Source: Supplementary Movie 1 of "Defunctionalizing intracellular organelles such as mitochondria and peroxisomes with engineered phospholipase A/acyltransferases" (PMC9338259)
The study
The authors build a tool in which a phospholipid-cutting enzyme, PLAAT3, can be directed to a chosen organelle in living cells with a drug, and test what this does to the organelle. The drug, rapamycin, makes two protein tags, FKBP and FRB, bind each other.

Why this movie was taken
It is a first test of the design, with full-length human PLAAT3 and mitochondria as the target. COS-7 cells express mCherry-FKBP-PLAAT3-FL (red, the enzyme) and CFP-FRB-MoA (cyan, an anchor on the mitochondrial outer membrane, which also marks the mitochondria). Panels left to right: red, cyan, merge. Rapamycin (100 nM) was added at about 5 min. Live wide-field fluorescence; the printed clock runs from 0.0 to 58.6 min over 59 frames, about 1 min apart. Scale bar 10 µm. A separate movie shows a catalytically dead version of the enzyme.

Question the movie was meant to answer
After rapamycin, does the distribution of the enzyme change, and does the shape of the mitochondria change, and if so how and when?

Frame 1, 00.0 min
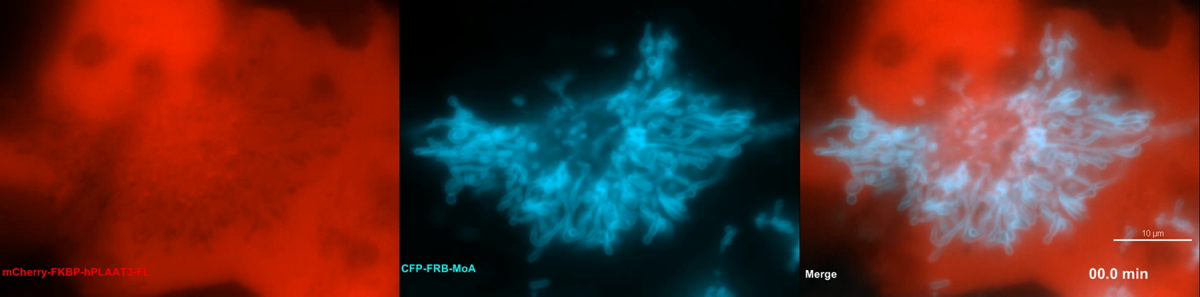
Before rapamycin, the two halves of the system are apart: the enzyme is spread through the cell and the anchor sits on mitochondria. PLAAT3 cuts fatty acyl chains from phospholipids, leaving lysophospholipids and free fatty acids. In lens cells, related work links it to organelle breakdown after it is recruited to damaged membranes. Here, rapamycin should join FKBP on the enzyme to FRB on the MoA anchor, holding PLAAT3 against the outer membrane. The test is whether that proximity alone lets it remodel a healthy organelle, whose shape normally reflects membrane composition, fission, fusion and pulling along microtubules.

mCherry-FKBP-PLAAT3 is diffuse, with no mitochondrial enrichment; faint darker streaks in the central cell probably mark cytosol displaced by mitochondria. Neighbouring cells also carry the enzyme, some more brightly, but most lack visible anchor. CFP-FRB-MoA outlines long tubules radiating from the cell centre toward the periphery, with brighter edges than interiors, as expected for an outer-membrane protein. The network is therefore largely tubular despite abundant cytosolic enzyme, so untargeted PLAAT3 has not collapsed it. Some rounded pieces, hairpins and closed loops already exist, perhaps from anchor overexpression or ordinary dynamics, so later rings alone will not prove an enzyme effect.

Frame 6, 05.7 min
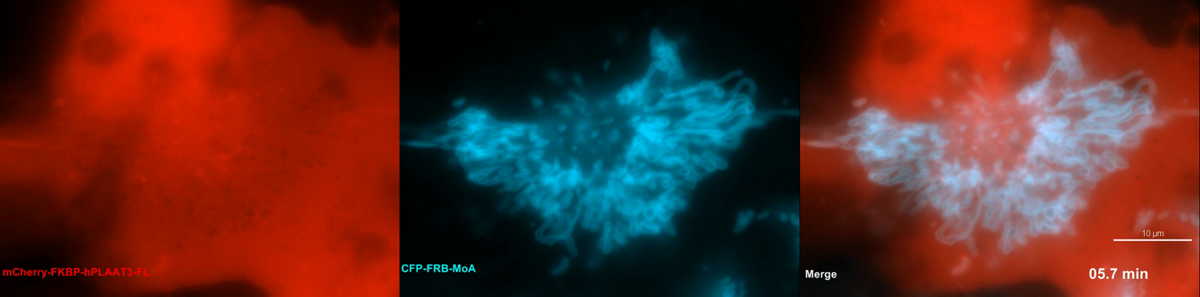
Rapamycin, added around the end of this interval, is just starting to work: at 5.7 min PLAAT3 appears on the mitochondria running into the thin process at the cell's left tip, and on a small body beside the tip. Until 4.0 min mitochondria there were darker than the surrounding enzyme, because they displace cytosol; now the process mitochondrion stands out as an enzyme-bearing strand that matches the MoA anchor. Elsewhere the enzyme is still mainly diffuse. Faint specks in the central cell were present before the addition and are not evidence of recruitment. A thin process has much surface for little volume, so the drug probably reaches working concentration there first.

The mitochondria meanwhile show how much they move without targeted enzyme. Peripheral tubules extend, slide and bend within a minute or two, and near the right-hand cell edge one arches into a long hairpin, probably as motors pull it along microtubules while its ends are held or blocked. The network stays mostly tubular and spread. Bending and looping are thus baseline behaviour; a PLAAT3 effect would need to be a sustained, network-wide shape change following enzyme arrival.

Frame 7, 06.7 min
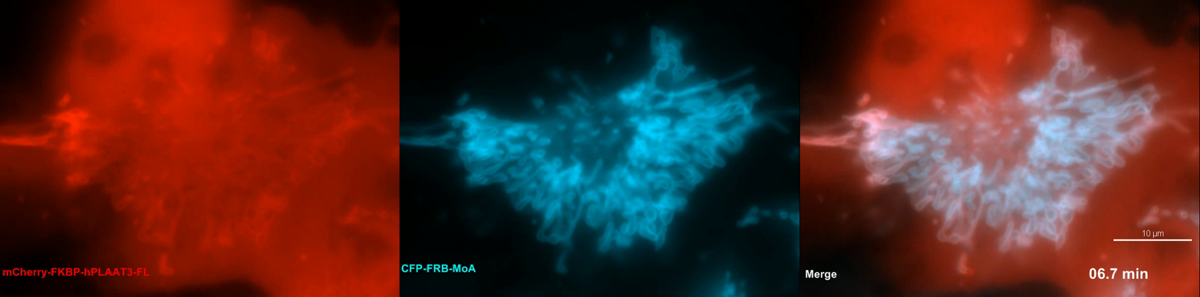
Rapamycin is now joining the two halves of the system across the cell: PLAAT3 is moving from the cytosol onto the mitochondrial outer membrane. The enzyme strongly outlines the mitochondria clustered at the left tip and in the thin process there, matching the MoA anchor. Fainter PLAAT3-marked tubules have appeared in every part of the network, including the lower and right periphery, the upper protrusion and the anchor-bearing mitochondria of the right-hand neighbour. The left tip's lead is real rather than only clearer for want of haze: it carries about a third more enzyme per anchor than the right periphery and half again as much as the dense centre, although haze adds signal to the centre. The drug may have reached the tip first, or the anchors there may have less competition for enzyme.

The mitochondria keep moving as before. The long hairpin at the right edge has given way to a more kinked loop, while thin straight tubules push outward beside it and other straight tubules persist. This is the same bending and sliding seen before the drug, with no clear response to lipid cleavage. The network remains spread and has not broken up, so the enzyme has arrived but no shape effect is evident.

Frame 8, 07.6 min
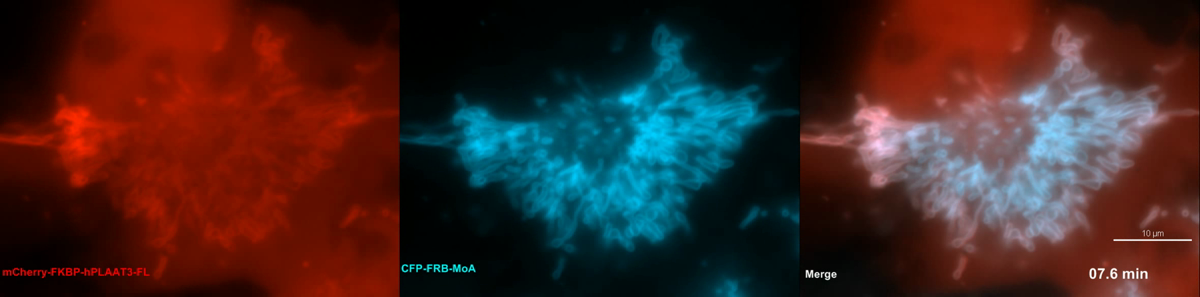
PLAAT3 recruitment has strengthened throughout the network. The enzyme now outlines tubules along the lower and right periphery and in the upper protrusion, matching the anchor, as the mitochondria gain contrast over the cytosolic haze. The separate anchor-bearing mitochondria at lower right also gain PLAAT3, and the haze around them falls relative to the bright diffuse area above, which has little visible anchor. That area, with its dark round inclusions, may be a neighbouring cell or a nucleus with nucleoli. Depletion that is stronger where anchor is available fits rapamycin draining a finite cytosolic pool onto FRB; bleaching is a poor explanation, since the enzyme signal was steady before the drug. Overall brightness is rescaled from frame to frame, so only differences within a frame count here. The left tip still leads, with about twice the enzyme per anchor of the dense centre.

Mitochondrial shape lags behind enzyme arrival. Near the right edge, kinked loops have given way to straighter parallel outlines. Some of these pairs of lines with rounded ends could be hairpins, but the anchor marks the outer membrane, so they could equally be the two walls of one wide tubule. The network remains extended and largely tubular: if PLAAT3 is already cutting lipids, too little has changed to alter its overall architecture.

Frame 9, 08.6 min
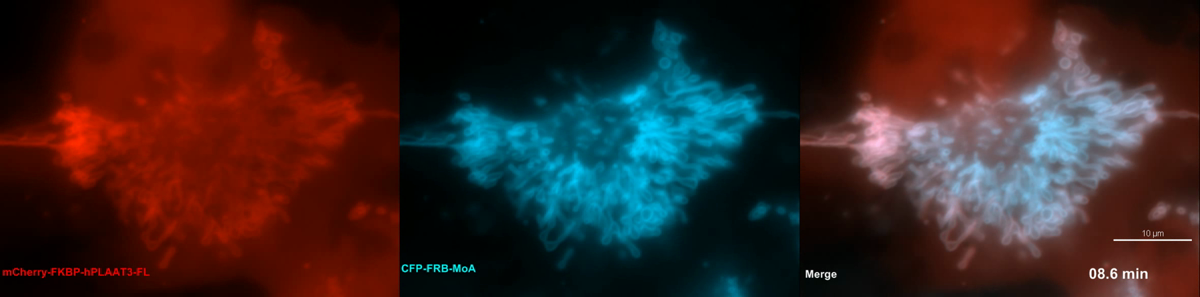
PLAAT3 recruitment is advancing unevenly. The enzyme outlines individual tubules along the lower and right periphery and in the upper protrusion, closely following the MoA anchor, but the crowded right-central mitochondria remain anchor-rich and enzyme-poor, with less than half the enzyme per anchor of the left tip. FKBP and FRB are thus pairing wherever anchor is available, but the edges of the cell fill before its dense middle. The bright diffuse area above keeps no mitochondrial pattern of its own. The sharpening of mitochondria against the remaining haze is the evidence for recruitment; absolute dimming is not, because brightness is rescaled between frames.

Mitochondrial shape is still ambiguous. At the upper right, a fairly straight tubule is followed by a broad curved outline, which may be a hairpin or the two walls, about 1.2 µm apart, of one wide mitochondrion; similarly wide outlines existed before the drug. Small closed outlines are clear in the upper protrusion and lower periphery, while many tubules remain long. Lipid cleavage may be starting to favour widening or curling, but the reach of the network is unchanged and bending also occurred before the drug.

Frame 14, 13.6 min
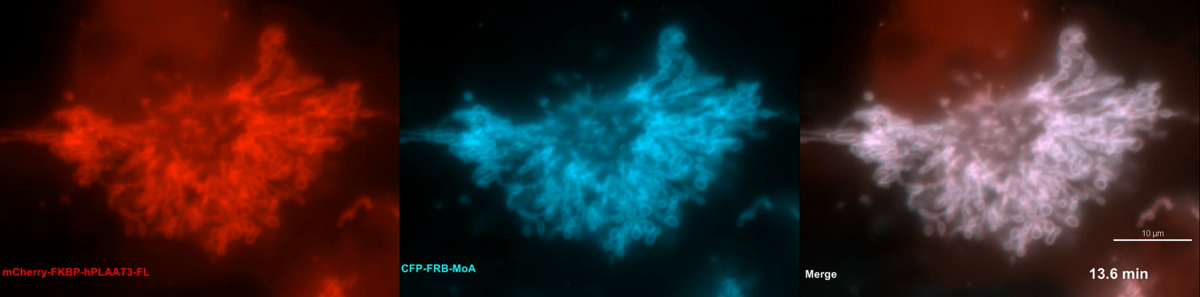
PLAAT3 loading of the mitochondria now reaches near-completion. The crowded right-central network, still anchor-rich and enzyme-poor at the start of this interval, gains enzyme progressively, lagging the left tip and periphery. By about 12.6 min it has nearly caught up, and by 13.6 min the PLAAT3-to-anchor balance is practically uniform. The densest mitochondria probably fill last because they offer the most FRB sites to a limited supply of enzyme or rapamycin; haze cannot explain the delay, since it would add enzyme signal there. The bright area above, with little visible anchor, stays diffuse.

Mitochondrial shape is now beginning to shift at the edges. Near the lower-right margin one mitochondrion is pinched into two beads at 9.6 min, and a free ring lies just outside the network from 10.6 to 12.6 min. Along the lower and right margins small rounded outlines accumulate and several persist for minutes, while protruding tubules there shorten or curl; the upper protrusion ends in a large rounded loop. Lipid cleavage could be altering membrane tension or curvature, but these outlines could be swollen ends or curled tubules. Long tubules remain at upper right and the network keeps its reach, so this is an early, partial change without collapse.

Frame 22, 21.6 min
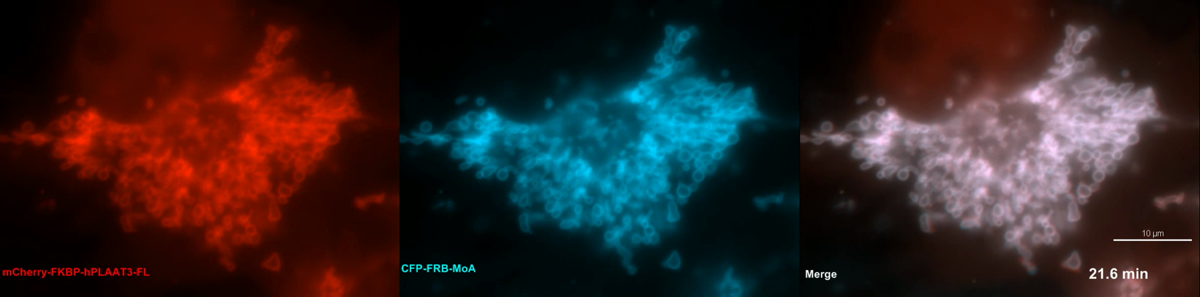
The mitochondrial network is now changing from tubules into separate rounded bodies, a sustained shift that follows PLAAT3 loading by several minutes. Closed outlines first gather along the lower margin, then spread to the right margin, left tip and upper protrusion, whose single large end loop gives way to a group of smaller ones. PLAAT3 and the MoA anchor still trace the same contours, so the enzyme stays on the membrane throughout.

Many outlines are wider than the original tubules, with empty centres, which fits swollen spheres better than simple cutting, although curled doughnuts can look the same in wide-field. At the lower edge, a body on a thin stalk at 18.6 min appears free by 20.6 min, suggesting fission. Lysophospholipids and fatty acids probably impair fusion, promote division or cause swelling; these frames cannot separate those routes.

Elongated mitochondria persist at upper right and the network keeps most of its reach, so conversion is incomplete. Drug or imaging stress remains possible without the catalytically dead control.

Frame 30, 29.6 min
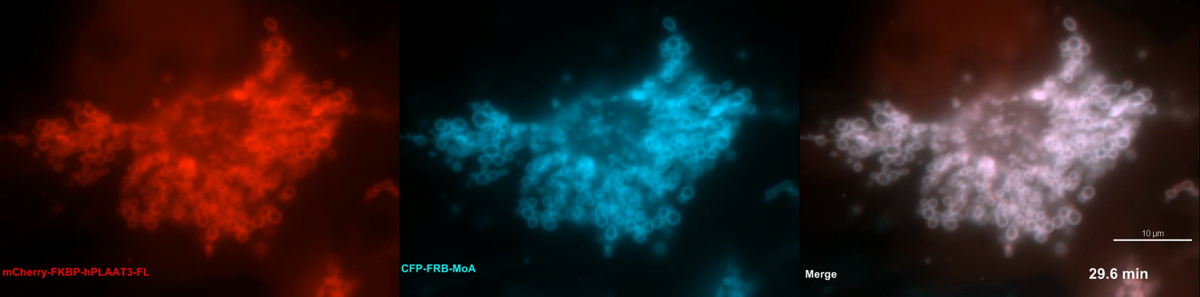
The conversion to rounded mitochondria is continuing, and it now reaches the upper-right region that had kept its long tubules. Rings gather at the ends and edges of those bundles, though some elongated mitochondria remain. One pear-shaped mitochondrion near the lower-right margin passes through a narrow-waisted form and is nearly spherical by 28.6-29.6 min, with no clear division, so rounding can occur without a visible cut. The rounded bodies, about 1-2 µm wide, mostly have a single thin rim of MoA anchor. That favours swollen spheres over curled tubules, which should give thicker or double rims.

PLAAT3 still matches the anchor, so the membrane-bound enzyme is retained. Lipid cleavage is probably weakening the membrane's ability to hold a tubular shape, perhaps with swelling inside.

The left-tip cluster now joins the main mass through a sparser stretch, and a rounded body sits apart at the end of the upper protrusion, so continuity is falling. Yet an enzyme-bearing mitochondrion in the right-hand neighbour stays elongated: recruitment does not round every mitochondrion on the same schedule.

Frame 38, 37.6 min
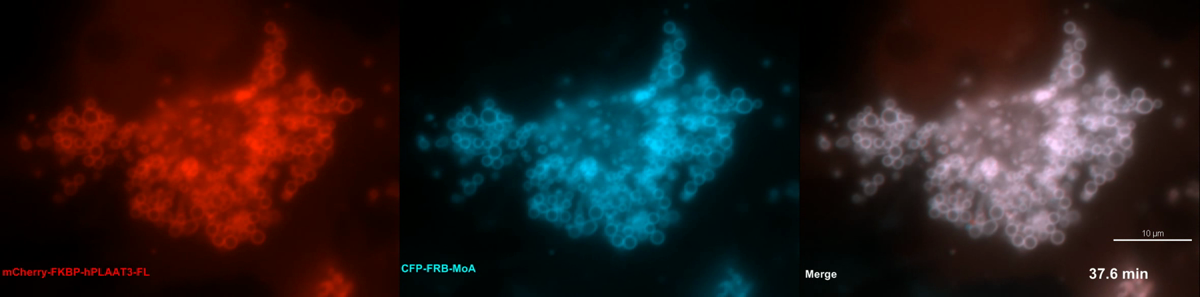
The remaining tubules are now collapsing into spheres, including most of the upper-right bundles that resisted longest, so conversion is close to cell-wide about half an hour after recruitment. One elongated mitochondrion there shortens through an oval to a near-perfect circle about 1.8-1.9 µm across between 29.6 and 36.6 min, without a visible cut. This strengthens the case that tubules can round up whole. The neighbour's enzyme-bearing mitochondrion, elongated and beaded until 34.6 min, is replaced by two separate rounded bodies from 35.6 min, so delayed rounding there probably involved a break as well. Separation continues in the main cell: the upper protrusion holds a row of distinct spheres, gaps open along the right margin, isolated rounded bodies lie beyond it, and the left-tip cluster loosens, with little left extending into its thin process.

The nearly circular single rims fit swollen mitochondria better than curled tubules. Lysophospholipids and fatty acids probably disturb the membranes enough to favour swelling and impair fusion, though matrix volume and fusion were not measured. PLAAT3 still follows the MoA anchor on these rims, so the outer membrane shows no obvious wholesale loss: the organelles are reshaped, with no clear sign of clearance yet.

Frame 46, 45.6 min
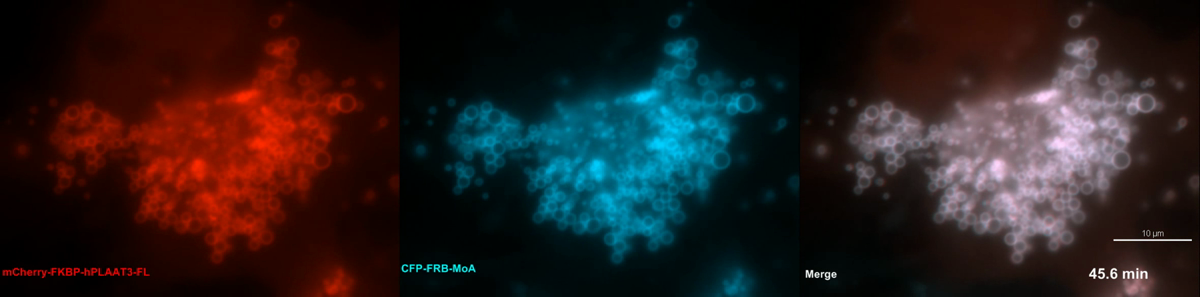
The mitochondria have largely finished rounding up, and the population of spheres is now separating and, in at least one place, apparently merging. At the upper-right edge, two touching spheres share a joined outline at 38.7 min, form one slightly angular body by 40.7 min and relax into a single circle by 41.6 min. The parents are unequal, about 1.5 and 1.8 µm across, and the product is about 2.15 µm. Pooling their membrane area would give about 2.3 µm and pooling their volume about 2.1 µm, so within the measuring error the size fits a merger without showing which was conserved. Overlap in wide-field could mimic this, but the intermediate shapes, with one outline and no visible wall between the two, favour coalescence. My earlier suggestion that lipid products impair fusion therefore looks too broad: outer membranes can probably still merge, while inner-membrane fusion is not visible here.

Elsewhere continuity keeps falling. The chain in the upper protrusion breaks up, leaving its end sphere isolated, and the lower margin loosens into distinct small spheres. PLAAT3 remains on the same rims as the MoA anchor, with no obvious clearance, so targeting has produced persistent, swollen-looking organelles rather than rapid disappearance.

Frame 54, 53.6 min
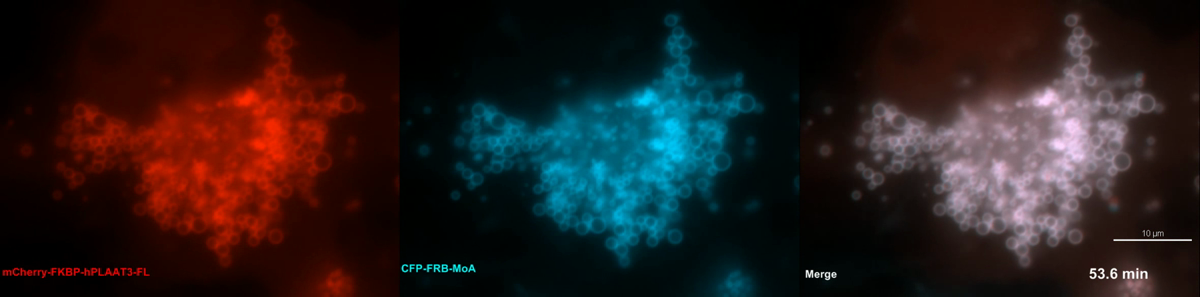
The mitochondria have entered a persistent rounded state: they still move and rearrange, but show little further swelling. The sphere formed by the apparent merger stays close to 2.15 µm across throughout, and a second large sphere at the right margin stays within about 2.1-2.25 µm. This suggests that membrane tension and internal volume have nearly reached a new balance rather than heading toward prompt rupture. The anchor-rich bundle along the upper cell edge remains too crowded to read: small round outlines show at its ends on and off, and its length wavers around 3 µm without lasting shortening, so it is probably a stack of overlapping mitochondria rather than a clear case of late rounding.

In the upper protrusion, spheres fill the gap below the isolated end body by 48.6 min and remain in a row. The separation I noted at 45.6 min was therefore partly reversible spacing, not steadily falling continuity; touching spheres need not be fused. The left cluster likewise rearranges from a compact group into looser strings, through residual transport, tethering or cytoplasmic movement.

PLAAT3 still matches the MoA anchor, with no obvious clearance. Sustained recruitment accompanies lasting remodelling, but cannot show whether lipid cleavage continues.

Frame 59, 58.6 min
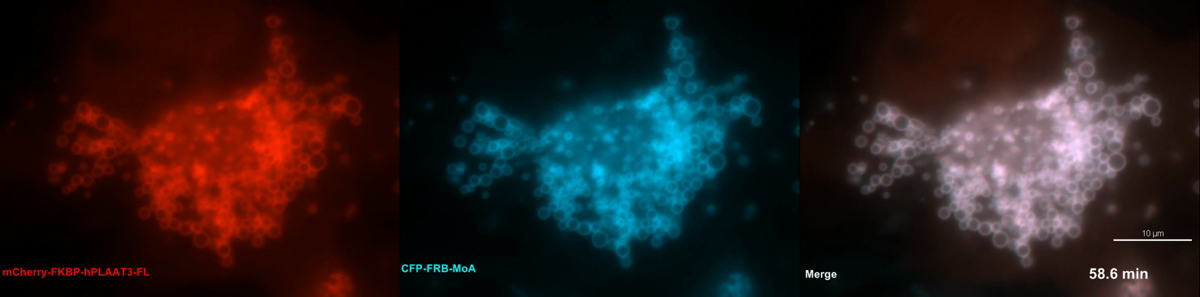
The mitochondria stay in the rounded state to the end, more than 50 minutes after PLAAT3 first reached them, with no return to tubules and no obvious clearance. The largest spheres at the right margin hold diameters of about 2.15 and 2.3 µm, so swelling seems to have nearly levelled off, while their positions still change. Mitochondria in the lower cell move apart, opening mitochondria-poor gaps from about 55 min, and the left cluster spreads into radiating strings of spheres. This is probably residual transport or cytoplasmic movement. The end sphere of the upper protrusion separates from its row again, consistent with reversible spacing.

PLAAT3 still coincides with the MoA anchor on the rims. Overall, recruitment took minutes, rounding followed over about half an hour, and the new shape then persisted. That order fits lipid cleavage altering the membranes, but only the catalytically dead enzyme can separate cleavage from tethering, drug or light effects. Rupture, membrane potential and matrix contents are not reported here.

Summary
Rapamycin links FKBP on PLAAT3 to FRB on the MoA anchor, placing a phospholipid-cutting enzyme on the mitochondrial outer membrane. At 0–4 min PLAAT3 was diffuse and the mitochondria were mostly long, moving tubules, with some loops already present. Recruitment began by 5.7 min in the thin process at the left tip, was present across the network by 6.7 min, and was nearly complete by about 13 min, with the dense central network filling last. Shape lagged: rounded outlines gathered at the lower and right margins from about 10–13 min. Across the cell the ring count was unchanged to 13.6 min, had nearly doubled by 21.6 min and had nearly tripled by 37.6 min, when the resistant upper-right tubules had mostly converted; it then levelled off. Some mitochondria rounded whole, at least one apparently divided, an anchor-bearing neighbour's mitochondrion gave two rounded bodies, and two spheres apparently merged. From about 45 min the spheres, the largest about 2.1–2.3 µm across, persisted and rearranged, without obvious clearance. PLAAT3 stayed on their rims. Lipid cleavage probably disturbed membrane shape, fission–fusion balance or internal volume, but none of these was measured.

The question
Enzyme distribution: answered clearly. PLAAT3 starts moving from cytosol to mitochondria within about a minute of rapamycin and stays there (compare 4.0, 5.7, 7.6 and 21.6 min). Brightness is rescaled between frames, so this rests on the pattern and on ratios within frames. Shape: the change itself is also clear. Tubules become separate, swollen-looking spheres over about half an hour, then persist (21.6, 37.6 and 58.6 min). The exact onset is uncertain because hairpins, wide outlines and loops existed beforehand. The cause is not shown by this movie alone, but the separate control supports catalysis: the lipase-dead enzyme is on mitochondria by 6.1 min, yet they stay tubular to 69 min with no rise in rings. Tethering, drug and imaging are therefore probably not sufficient, within the limits of one main cell in each movie. Swelling is inferred from single wide rims, and wide-field images cannot measure volume or prove that touching spheres are separate.

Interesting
1. Mitochondria loaded unevenly: at 9.6 min the left tip had about twice the enzyme per anchor of the dense centre, and the two were equal by 13.6 min. Limited enzyme or drug shared among many FRB sites could explain this. High confidence in the delay, because haze would hide rather than create it; moderate for the cause. The early-loaded tip was not clearly the first to round. Test: confocal imaging while varying anchor level and rapamycin dose, asking whether loading time predicts rounding time.

2. Two spheres seemed to coalesce at 38.7–41.6 min. Parents of about 1.5 and 1.8 µm would give about 2.3 µm if area were pooled, or 2.1 µm if volume were; the observed 2.15 µm cannot firmly decide between them. Outer membranes may still fuse, perhaps helped by altered lipids; in other work synthesis of one lysophospholipid, lysophosphatidic acid, helps sustain mitochondrial fusion (PMC10897490). Moderate confidence in the merger, low for its cause, from one event. Test: photoactivatable matrix and outer-membrane markers, with and without mitofusins.

3. Spheres nearly stopped enlarging yet kept moving and stayed spread through the cell. They may have reached a volume–tension balance while retaining cytoskeletal links. Moderate confidence for the plateau, from a few traceable spheres; low for its cause. Test: matrix and membrane-potential markers, osmotic shifts, and microtubule depolymerisation.

